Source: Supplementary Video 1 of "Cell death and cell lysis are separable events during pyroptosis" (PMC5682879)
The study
The authors use time-lapse fluorescence microscopy to follow single mouse bone marrow-derived macrophages after RodTox, a two-protein reagent (anthrax protective antigen plus LFn-PrgJ) used to activate the NAIP2/NLRC4 inflammasome.

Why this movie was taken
It is the RodTox condition without added glycine (an anti-lytic reagent used in a companion movie). The culture is a 1:1:1 mixture of wild-type tdTomato-expressing cells (red), wild-type GFP-expressing cells (green) and non-fluorescent caspase-1/11-deficient cells, included as an internal control. tdTomato and GFP are cytosolic. Sytox Blue (blue), in the medium, is a nucleic acid dye excluded from cells with intact plasma membranes. Layout: top left, merged with transmitted light (DIC); top right, tdTomato; bottom left, Sytox Blue; bottom right, GFP. 60 frames; no clock or scale bar is seen in the frames supplied, and the frame interval for this movie is not stated (other experiments in the paper used 45 or 75 s).

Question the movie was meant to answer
How do Sytox Blue staining, tdTomato and GFP signals change over time in individual cells of each type after RodTox?

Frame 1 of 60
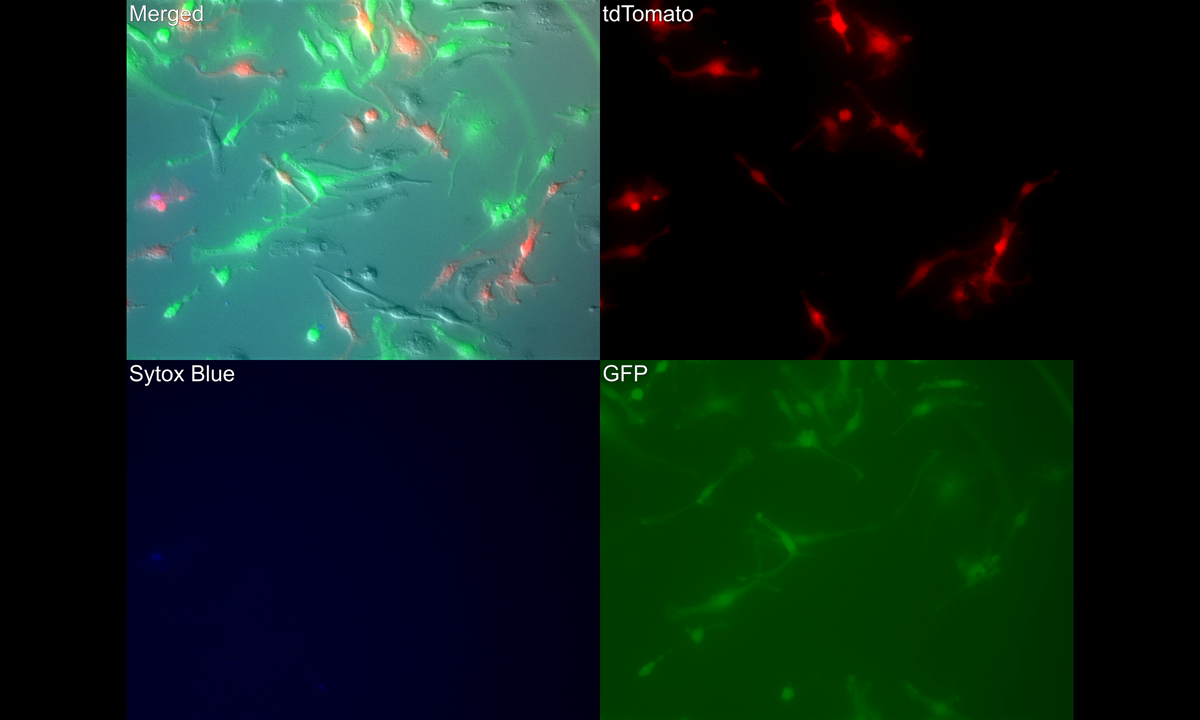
The culture mixes two kinds of wild-type bone marrow macrophage, marked by cytosolic tdTomato or GFP, with unlabelled caspase-1/11-deficient cells, all exposed to the same RodTox. From other work, protective antigen carries LFn-PrgJ into the cytosol, where NAIP2 binds the bacterial rod protein PrgJ and recruits NLRC4 into an inflammasome. This activates caspase-1, which cleaves gasdermin D, and its N-terminal fragments form pores in the plasma membrane. The deficient cells can sense the rod protein but lack the protease that should execute lysis, so they test whether death depends on the caspases or on general toxicity.

The two readouts separate steps of membrane failure. Sytox Blue staining reports that the small dye can reach nucleic acid, while loss of tdTomato or GFP reports escape of much larger proteins. Their order could distinguish limited permeability from rupture.

At this point nearly all macrophages still have intact membranes: labelled cells retain their protein along spindle-shaped bodies and long processes, unlabelled cells are spread too, and Sytox is almost absent. One ragged, blebbed tdTomato cell has a Sytox-positive spot, and a faint speck lies beside a rounded GFP cell; these are probably early or pre-existing damage, or attached debris.

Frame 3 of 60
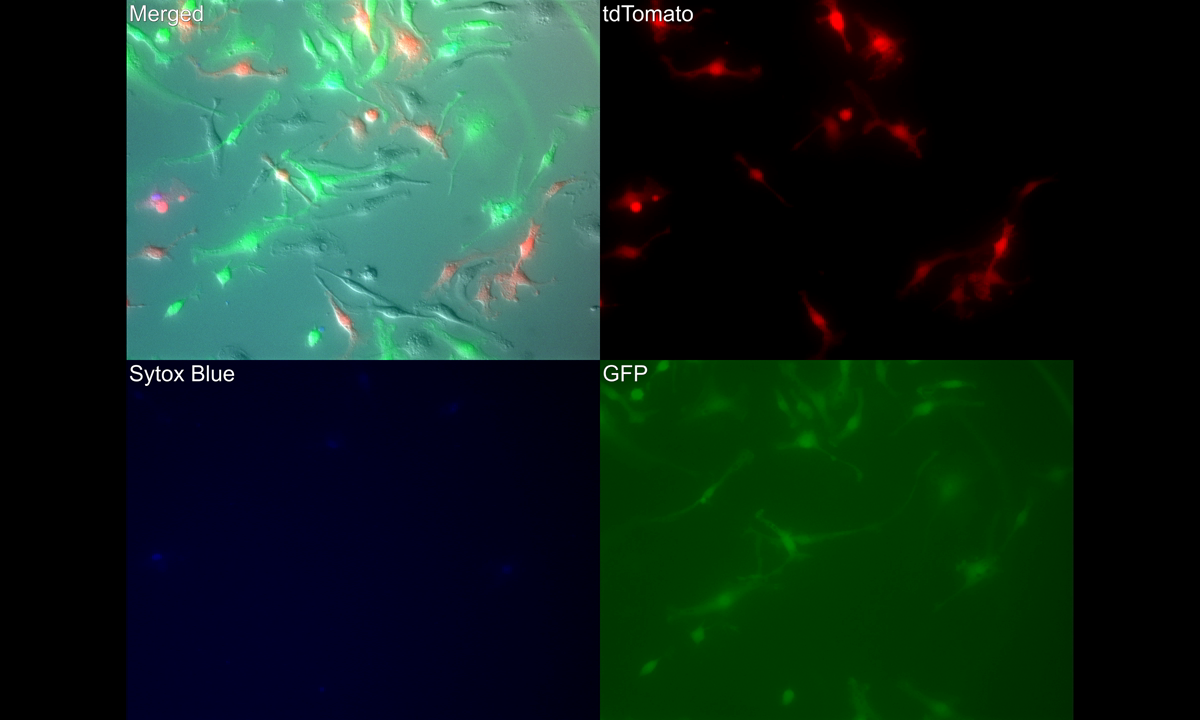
The first wild-type macrophages are now losing their barrier to small molecules while still holding most of their cytosolic protein. Faint, nucleus-sized Sytox staining has appeared in at least four GFP cells, including the vacuolated one and an elongated one near the upper left edge, and in one bright tdTomato cell, with a trace in each a frame earlier. Each remains clearly fluorescent and attached, so dye entry precedes any obvious bulk protein loss.

That order fits early gasdermin D pores, though the pores themselves are not seen. In structural work they are wide enough to pass proteins of GFP's size, so retention here probably reflects few pores or little elapsed time rather than strict size exclusion. The vacuolated cell has drawn in slightly, without clear ballooning.

No unlabelled cell has become clearly Sytox-positive, consistent with caspase-dependent permeabilization, but five cells are too few to decide. The speck still lies beside its rounded GFP neighbour, favouring debris.

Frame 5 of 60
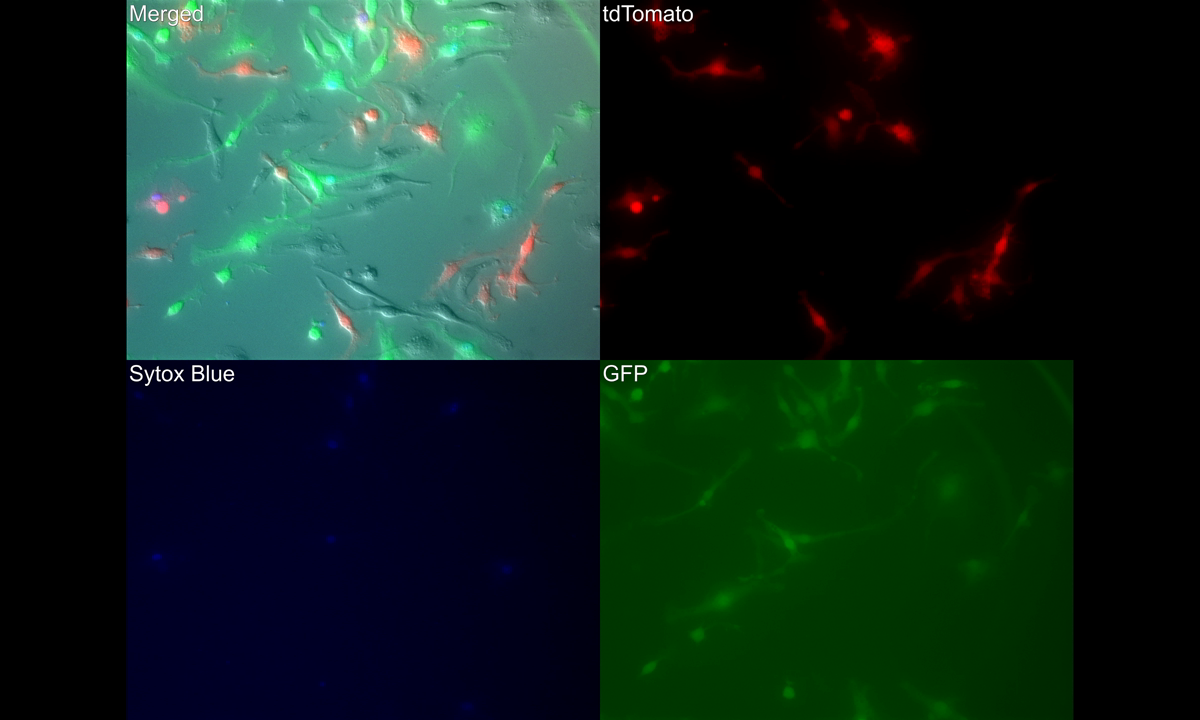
Two of the five macrophages that admitted Sytox first have now lost most of their cytosolic protein, so dye entry came before large-scale leakage. The vacuolated GFP cell and the bright tdTomato cell are still well filled one frame earlier, then fade sharply within a single frame interval while their nuclear Sytox strengthens. So abrupt a loss probably reflects lytic rupture, although rapidly accumulating gasdermin D pores could contribute; bleaching is unlikely because neighbours stay bright. The other three early dye-positive cells still hold GFP, so the delay between the steps varies from cell to cell.

Sytox is spreading to additional nuclei, including one in the upper GFP cluster and one in a GFP cell near the lower edge. Another lies along the crowded GFP spindle, where an overlapping unlabelled cell cannot be excluded. Elsewhere, a tdTomato cell has retracted its process and become compact without visible Sytox, suggesting that its shape changed before detectable permeabilization. The clearly separate unlabelled cells remain spread and Sytox-negative, strengthening the case for caspase dependence.

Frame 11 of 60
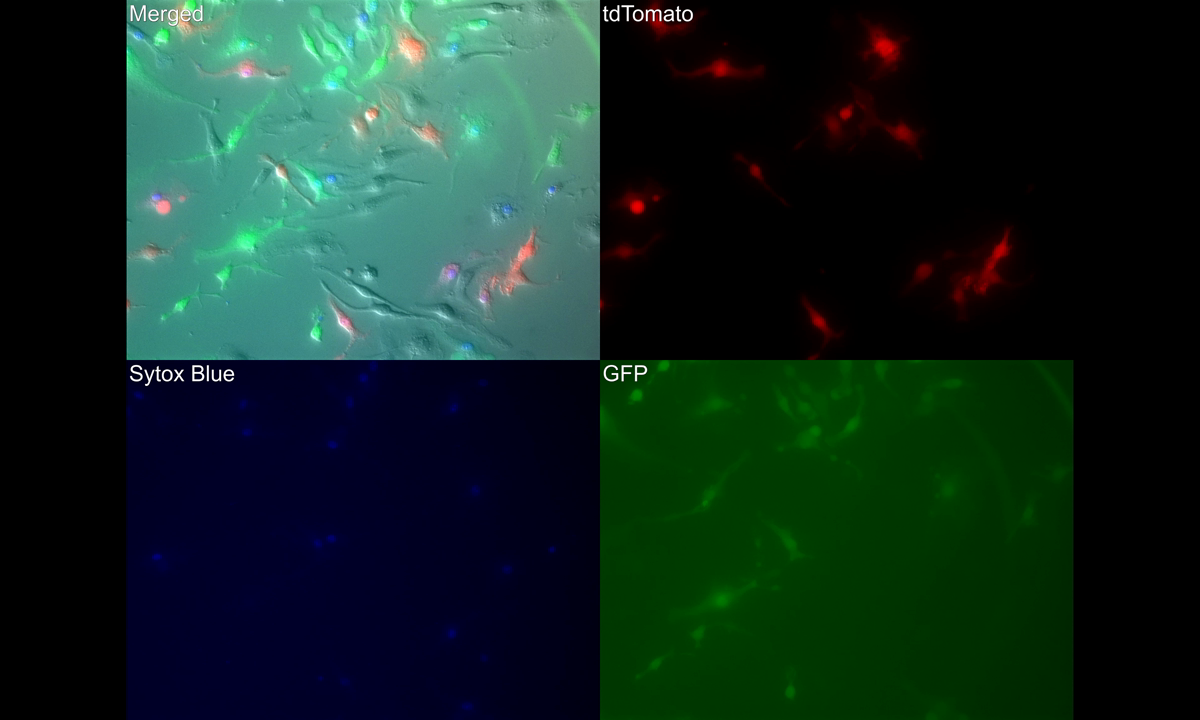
Pyroptosis is spreading unsynchronised through both wild-type populations, and membrane failure still unfolds in steps. Sytox has newly reached nuclei in several macrophages that still hold their marker, including two tdTomato spindles, the broad, flat GFP cell and a second GFP cell at the centre. In the lower tdTomato cluster, one cell admits dye early in the interval and keeps substantial, though dimming, tdTomato several frames later. By contrast, the tdTomato cell at the end of that chain shows Sytox for only about two frames, still well filled, before it empties and collapses to a small remnant. Such variation probably reflects how fast each cell accumulates gasdermin D pores and whether it can delay rupture by membrane repair.

In the upper cluster, permeable GFP cells swell out smooth, rounded, GFP-filled bodies beside their stained nuclei. In other work pyroptotic macrophages swell osmotically before they rupture (PMC6294780), so these are probably ballooning membrane blebs.

The earlier ambiguity at the centre now favours a GFP cell: its long process loses GFP beside the already stained nucleus. Other GFP cells toward the lower left extend processes, so not every exposed wild-type cell has failed. The clearly separate unlabelled cells remain spread and Sytox-negative, further supporting caspase dependence.

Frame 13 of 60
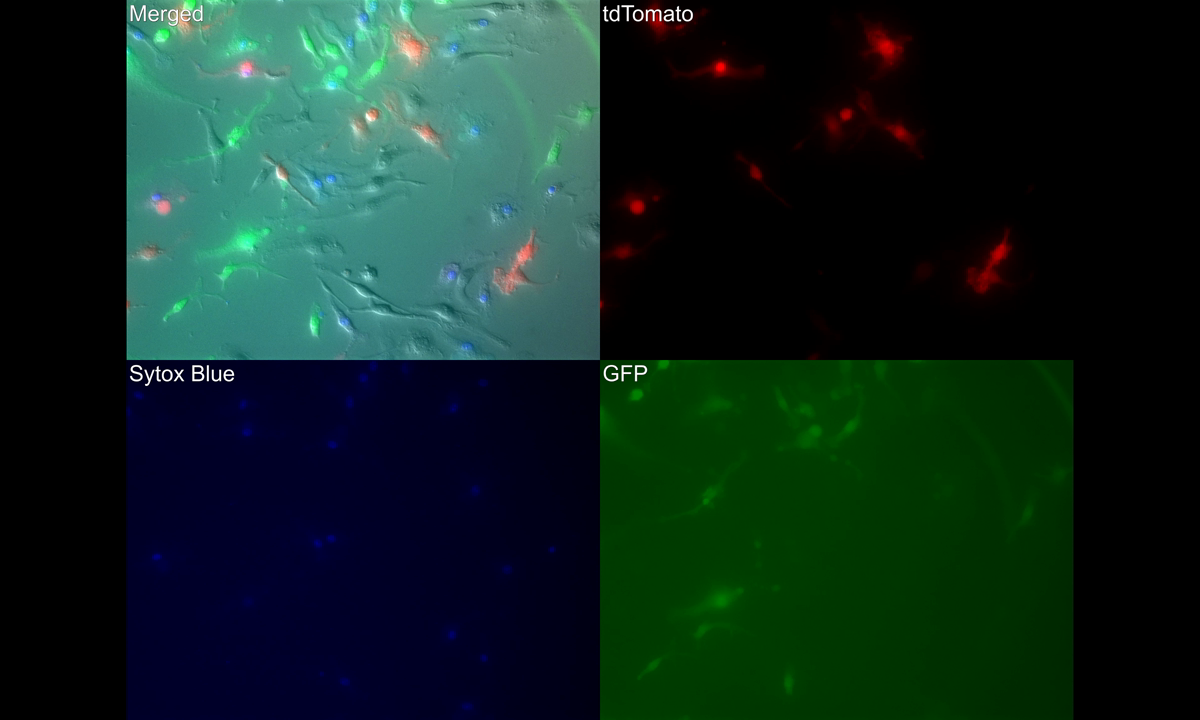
Several macrophages that had already admitted Sytox now lose their cytosolic protein, completing the second step of membrane failure in both wild-type populations. The second GFP cell at the centre, the broad, flat GFP cell and the lower tdTomato spindle all start well filled, fade through an intermediate level and are nearly empty by the end, while their nuclei keep Sytox. The slower-leaking tdTomato cell in the lower cluster also loses most of its protein, and a neighbour there that admitted dye around frame 10 empties within one frame. The spindle keeps its elongated, attached outline after emptying, so protein release need not bring collapse. The intermediate fade suggests escape through a limited opening, either many gasdermin D pores or a local tear, but these frames cannot tell which.

Dye entry also continues: the large GFP cell at lower left gains Sytox while still bright. The upper tdTomato spindle, its nucleus already stained, keeps its protein but begins to gather it into a rounded body bulging beside that nucleus, probably a swelling bleb. Emptied wild-type cells now resemble unlabelled ones, so they must be tracked back; the spread cells unlabelled from the start remain Sytox-negative.

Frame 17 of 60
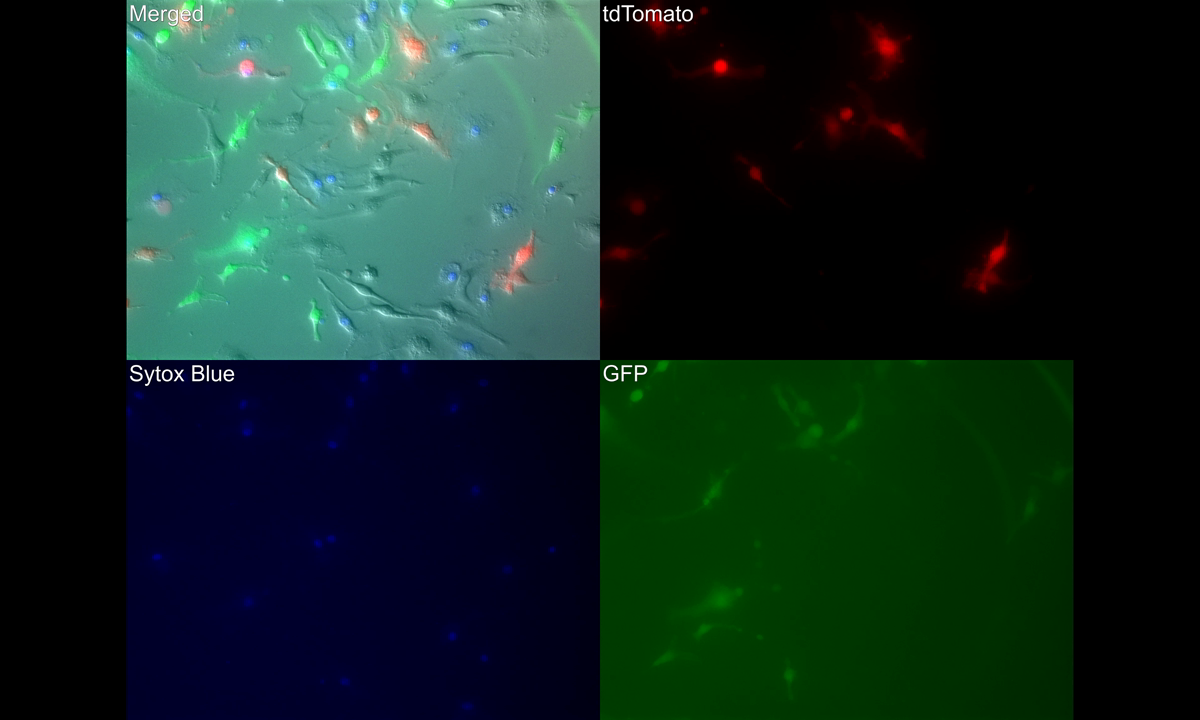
Membrane failure now advances mainly in macrophages that were already permeable, with no clearly new Sytox-positive nucleus. The GFP cell near the upper left loses its remaining GFP while its nucleus stays stained. The rounded tdTomato body beside a Sytox-positive nucleus at the left dims progressively over several frames. This gradual drain suggests a restricted exit, probably a cytosol-filled bleb leaking through pores or a small tear, rather than instant rupture.

Others tolerate dye entry for longer. The upper tdTomato spindle balloons: its tdTomato collects in an enlarging, smooth sphere beside its own stained nucleus, bright and without visible loss. Osmotic swelling through ion-permeable pores would do this, and in other work pyroptotic macrophages balloon in the same way when NINJ1, which executes rupture, is missing (PMC9754625). The large GFP cell at lower left also stays bright although its nuclear Sytox has strengthened. Membrane repair may help both, but it is not seen here.

Several Sytox-negative wild-type cells remodel. A GFP cell at upper left draws in its process and becomes lumpy, possibly before permeabilization, while GFP cells below simply rearrange their processes. Cells unlabelled from the start also change shape yet exclude Sytox, so shape change alone does not mark lysis.

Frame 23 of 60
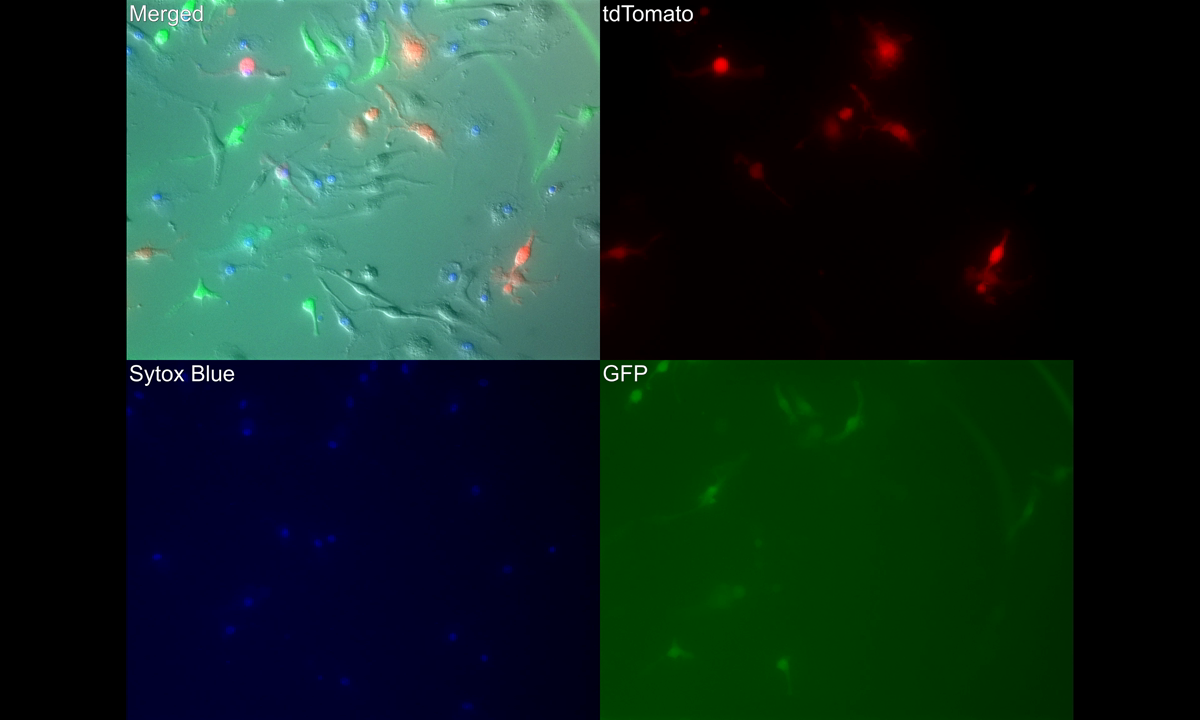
Delayed rupture now catches up with macrophages that had seemed to tolerate permeability. The large GFP cell at lower left, Sytox-positive since about frame 11, stays bright to about frame 20, then drains over about two or three frames. A small rounded body beside it keeps some GFP, probably a bleb partly sealed off from the leaking cytosol. In the upper cluster, the ballooned GFP body beside one of the first nuclei to stain, already dimming slowly, also fades to a dim trace late in the interval, some twenty frames after dye entry. For both cells, holding protein was a delay, not rescue.

Dye entry resumes around frames 18-19 in two wild-type cells with different outcomes. The small GFP cell just below the large one empties within about a frame or two, whereas the central tdTomato spindle becomes compact and keeps much of its protein, dimming only modestly. Such variation fits differing rates of pore accumulation or repair, neither seen here.

The lumpy GFP cell at upper left still excludes Sytox, so its retraction has not yet led to permeabilization. The clearly separate unlabelled cells also remain Sytox-negative.

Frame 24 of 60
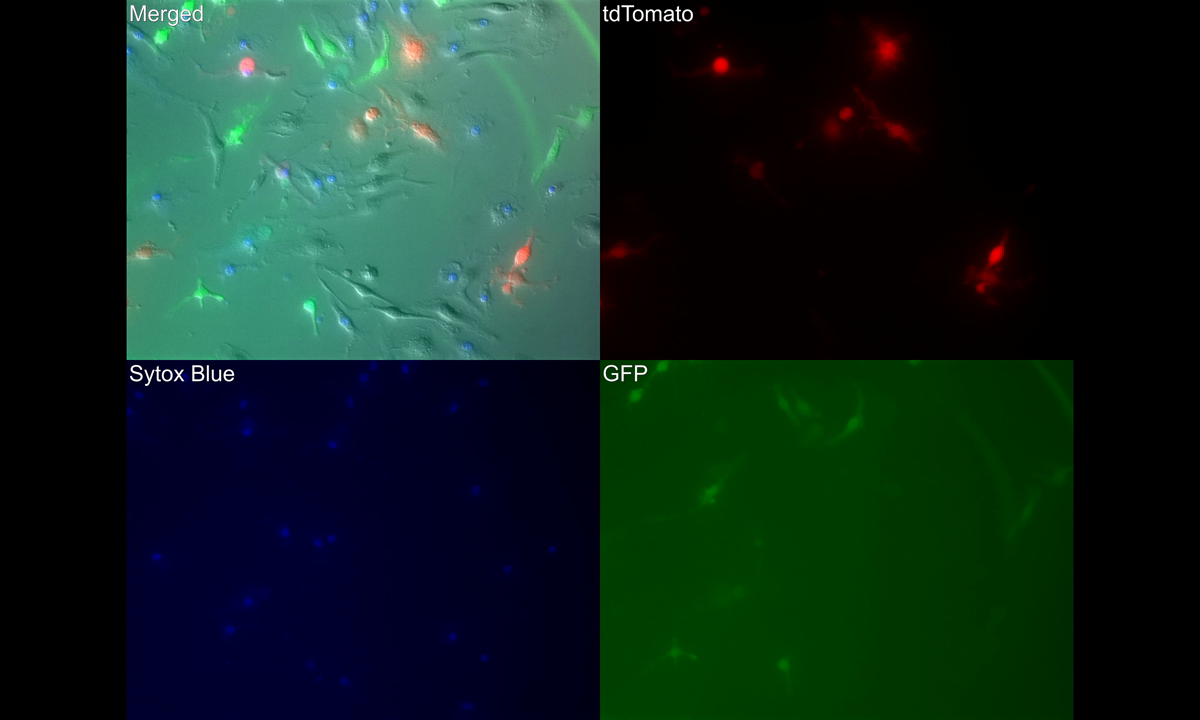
A macrophage that had stayed intact until now has begun to permeabilize. The compact GFP cell near the lower edge, with its trailing process, showed a faint Sytox spot over its body a frame ago; the signal now strengthens over the nucleus while the cell stays well filled with GFP, again putting dye entry before bulk protein loss. It probably reflects the first gasdermin D pores.

Cells further along keep leaking. The small rounded body beside the drained GFP cell at lower left loses much of its remaining GFP, so it was at best temporarily separated from the leaking cytosol. The Sytox-positive central tdTomato spindle dims further, particularly along its process, which suggests a slow leak rather than stable retention.

The neighbouring GFP cell at lower left extends a process without detectable Sytox, so it still appears motile and intact. Clearly separate cells unlabelled from the start remain spread and Sytox-negative, unchanged as the caspase-deficient control.

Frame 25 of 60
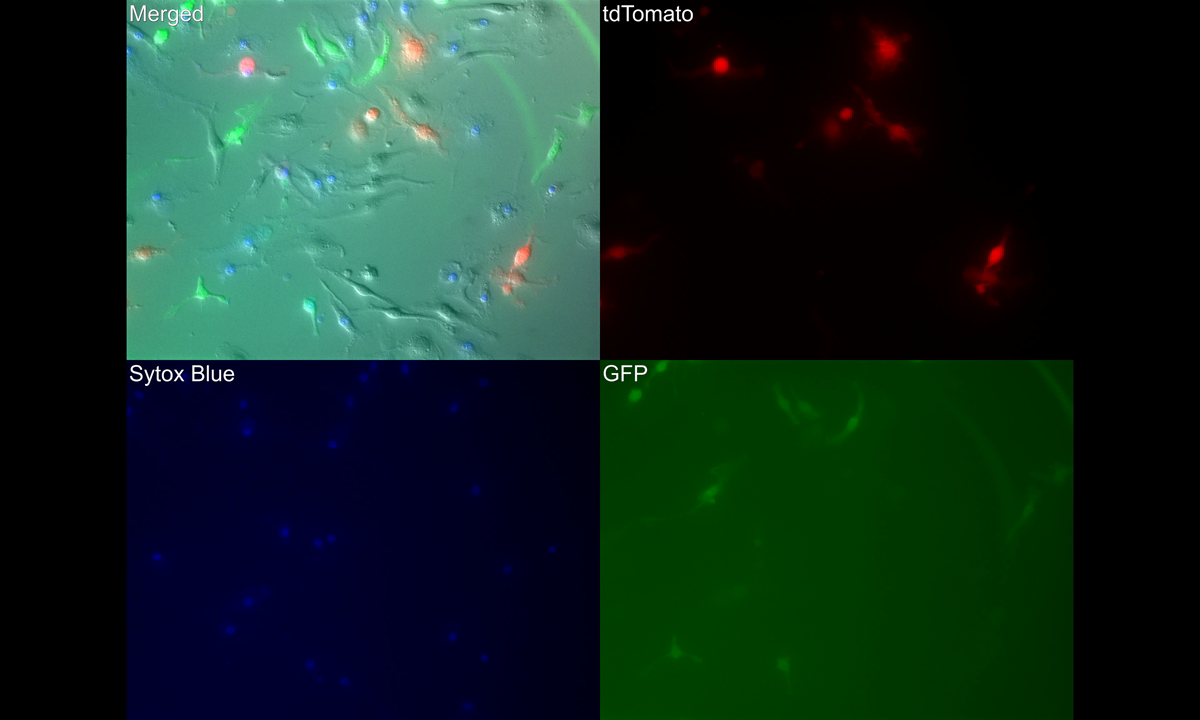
The compact GFP macrophage near the lower edge is now well into the permeable stage. Its nuclear Sytox strengthens again and it keeps its trailing process and most of its GFP, but the body has dimmed by about a third over the last two or three frames while Sytox-negative GFP neighbours stay nearly level. Some protein has therefore probably begun to leak after the dye entered. A growing number of gasdermin D pores could account for both, with binding to nuclear DNA building the dye signal over successive frames.

Cells already permeable continue to drain. The central tdTomato spindle loses nearly all the signal from its process and keeps only a dim body, so its earlier retention was slow leakage rather than recovery. The rounded body beside the drained GFP cell at lower left also fades to a trace.

The clearly separate cells unlabelled from the start still exclude Sytox, and one near the centre reshapes its edge, so it appears to remain active.

